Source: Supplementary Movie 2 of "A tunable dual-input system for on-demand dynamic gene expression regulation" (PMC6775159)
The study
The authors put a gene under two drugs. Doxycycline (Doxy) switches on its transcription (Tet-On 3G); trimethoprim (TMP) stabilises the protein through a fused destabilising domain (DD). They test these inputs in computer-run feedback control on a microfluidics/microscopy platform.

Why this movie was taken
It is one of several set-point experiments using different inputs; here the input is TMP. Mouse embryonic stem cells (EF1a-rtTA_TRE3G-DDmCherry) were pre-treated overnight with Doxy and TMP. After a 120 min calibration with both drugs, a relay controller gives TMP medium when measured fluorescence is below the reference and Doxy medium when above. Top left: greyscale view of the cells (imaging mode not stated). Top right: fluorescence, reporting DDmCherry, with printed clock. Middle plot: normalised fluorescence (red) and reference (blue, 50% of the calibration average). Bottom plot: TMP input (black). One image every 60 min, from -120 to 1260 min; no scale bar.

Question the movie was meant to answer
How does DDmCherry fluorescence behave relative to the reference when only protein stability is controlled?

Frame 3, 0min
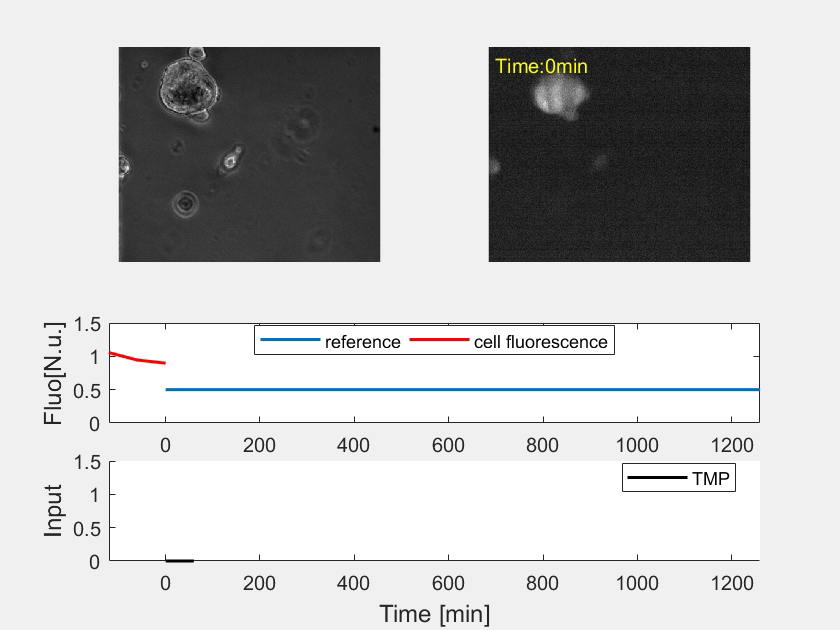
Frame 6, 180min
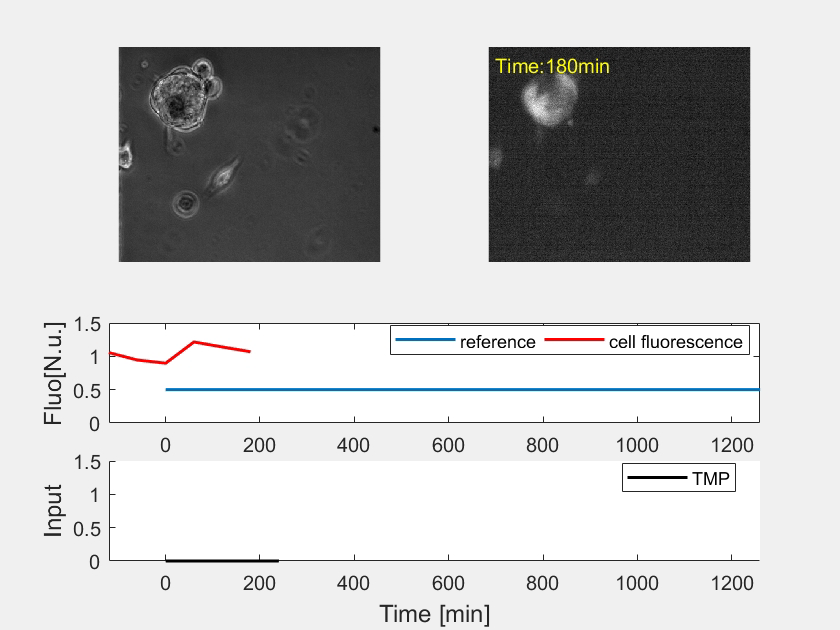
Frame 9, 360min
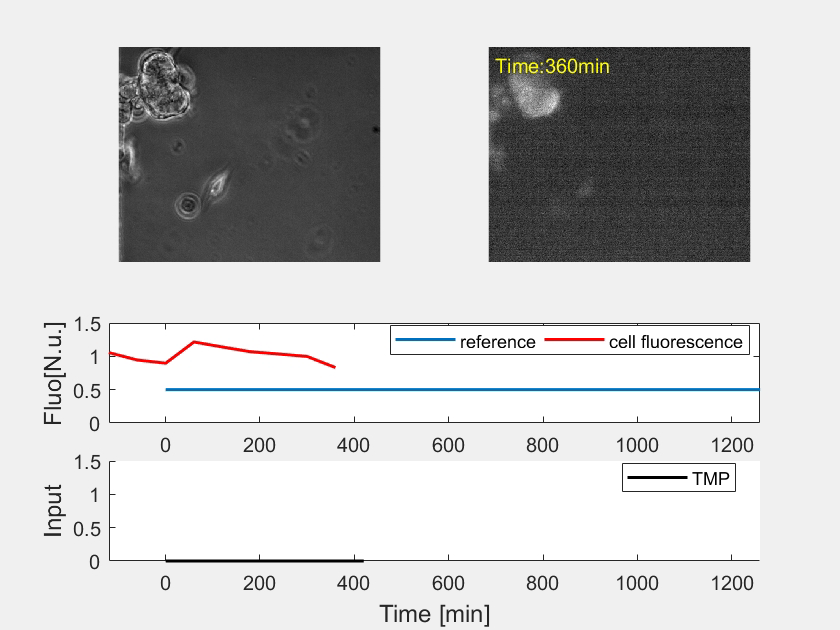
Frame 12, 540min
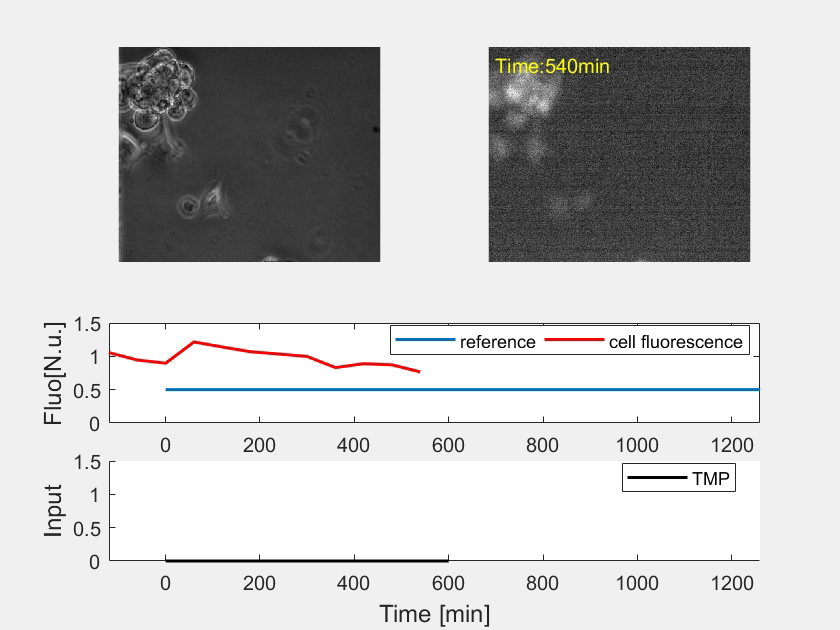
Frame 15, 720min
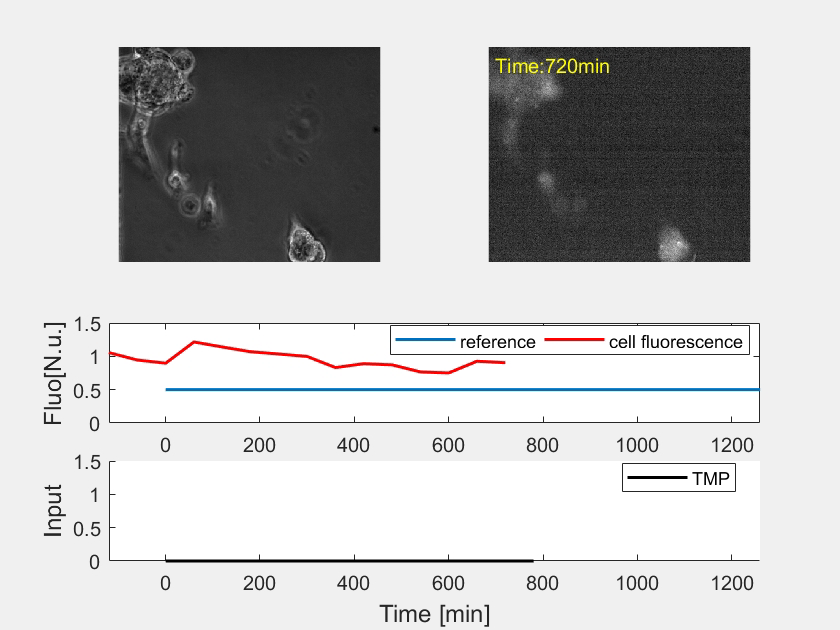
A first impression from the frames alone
DDmCherry settles on a floor above half its calibrated level, so the TMP relay never switches. Seen: TMP input is 0 from 0 to 1260 min. The normalised level never reaches 0.5, is lowest at about 0.63 (1020 min) and ends near 0.73. Established: an unliganded destabilising domain is sent to the proteasome while Doxy keeps transcription on. Inference: synthesis may outrun unliganded clearance, so stability control alone has too little dynamic range for this set point. Residual TMP, saturated proteolysis or unsubtracted background could also hold the level up. The run is a washout in practice and does not test regulation.

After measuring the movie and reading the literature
Reporter curve stays high while main colony dims
The plotted curve never falls to the target, so the controller never adds the stabilising drug, as the paper itself reports; but the paper's own steady-state data put the protein without the drug near one fifth of maximum, and the main colony in this one movie seems to dim more than the curve shows.

Cells making a destabilised red protein were kept on Doxy, so the gene stayed on, while the controller could add TMP to protect the protein. In this single run the plotted signal was below the half-maximum target at 0 of 22 controlled time points: lowest 0.63 at 1020 min, 0.73 at the end, TMP off throughout. The reader saw this correctly. The paper plots it as Fig. 3b and says control fails; a reviewer called it a condition without control action. The reader's remark that the run is a washout in practice is therefore fair, and already made.

The proposed biology, that synthesis outruns clearance of unprotected protein, does not hold. In the same line, Doxy without TMP gives 0.21 of the TMP-treated level at 24 h and 0.27 at 14 h before background subtraction (Fig. 2c). With synthesis blocked, unprotected protein halves in about 2 h. The paper's model crosses the target 2 h after clean TMP removal. A set point of 0.5 is well within range; something particular to this run keeps the curve high.

Two causes remain, neither proven. TMP may have lingered: about 7 nM would hold 0.7. Against this, plain medium in movie 3 brought the signal below target by about four hours, but flow in the present run is untested.

Or the measurement may be off. The image is rescaled in every frame, so I scaled cell brightness to camera noise. The mean over cells then falls below half in 12 of 12 mask settings, averaging 0.32-0.50 late, while the curve says 0.71. At the base mask the same measure follows the curve in 5 of 5 other movies, falling or steady. But the evidence is mixed: the first bright colony falls to 0.25, left-edge cells to 0.48, dim isolated cells only to 0.76, most median-pixel values are at or above 0.5, and total light is 0.63. The fall is carried mainly by the first colony, which also changes shape and leaves the field, while a second enters at 600 min. Rising camera noise would exaggerate it. Raw images are needed.

Verdict: the plotted non-crossing is real and published; the dynamic-range explanation is contradicted by the paper's own data; a curve-image mismatch in this movie is possible, at about one in three. Movies 1 and 7 also never switch. The table's IAE and ITAE entries for this movie look swapped.

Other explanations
1. Too little dynamic range, synthesis outruns unliganded clearance (first reader's main inference): about 0.05. AGAINST: with 1000 ng/mL Doxy, MFI 1812 without TMP and 8547 with 100 nM, ratio 0.21, or 0.19 after subtracting 286; 14 h series 1822/6669 = 0.27, or about 0.23 subtracted (Fig. 2c). Chase: Doxy alone about 0.5 at 2 h, 0.1 at 8 h (Fig. 1g). The paper's model gives 0.22, crossing 0.5 at 2.0 h. This meets the reader's refutation criterion. FOR: only the plotted trace.

2. Slow or incomplete TMP washout: about 0.35. FOR: about 7 nM left (2 nM if the printed constant is in nM) would hold 0.7; 10 nM gives 0.78; even the ruler falls far more slowly than ideal washout; the authors lowered doses for the beta-catenin reporter as possibly easier to wash out. AGAINST: in movie 3 plain medium brings the signal below 0.5 by about 240 min, faster than the 6.3 h half-life expected if TMP stayed. Not tested in this run.

3. Saturated proteolysis: about 0.03; the same doses in culture reach 0.2.

4. Changing population (a second colony enters at 600 min): contributor, about 0.5; cannot explain values of 1.0 or more up to 300 min.

5. Plot right, ruler wrong (noise rose, or dimming reflects colony shape or focus): about 0.35. FOR: isolated cells 0.76, medians, flux. AGAINST: 5 of 5 control movies agree at the base mask; stripe/noise ratio constant at 0.23, though that test cannot see a gain change.

Rivals 2, 4 and 5 overlap; the figures do not sum to 1.

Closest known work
PMC6775159 (source; opened): same observation in Fig. 3b and text. What is left as new is only the unexplained conflict of that level with its own Fig. 2c, and the possible curve-versus-image mismatch in 1 of 6 movies. PMC13288455 (review of the ecDHFR destabilising domain; opened at passages): nearest other paper opened; discusses leakiness of such systems generally; no TMP-only relay control found in those passages. PMC6804886 (DHFR-domain ligands in vivo; abstract only, not opened): different question. Fracassi 2016 (Tet-Off relay control, cited by the source): not found in my searches, not opened.

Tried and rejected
Raw grey levels: rejected, rescaled each frame. Median pixel: not a valid tracker of the plots in general (poor in movies 1 and 5) and depends on how much background the mask holds, but reported because it goes against the ruler in most settings. Total flux: moderate fit in movie 2, fails in movies 1 and 7. Row pattern: per-frame match only about 0.5. First threshold on noise: biased, replaced by phase masks. Display saturation: at most 0.05% of cell pixels. Digitised points overlapping legends were discarded; movie 2 values at 840 and 900 min come from a check. Not checked: movies 6 and 8; raw images.

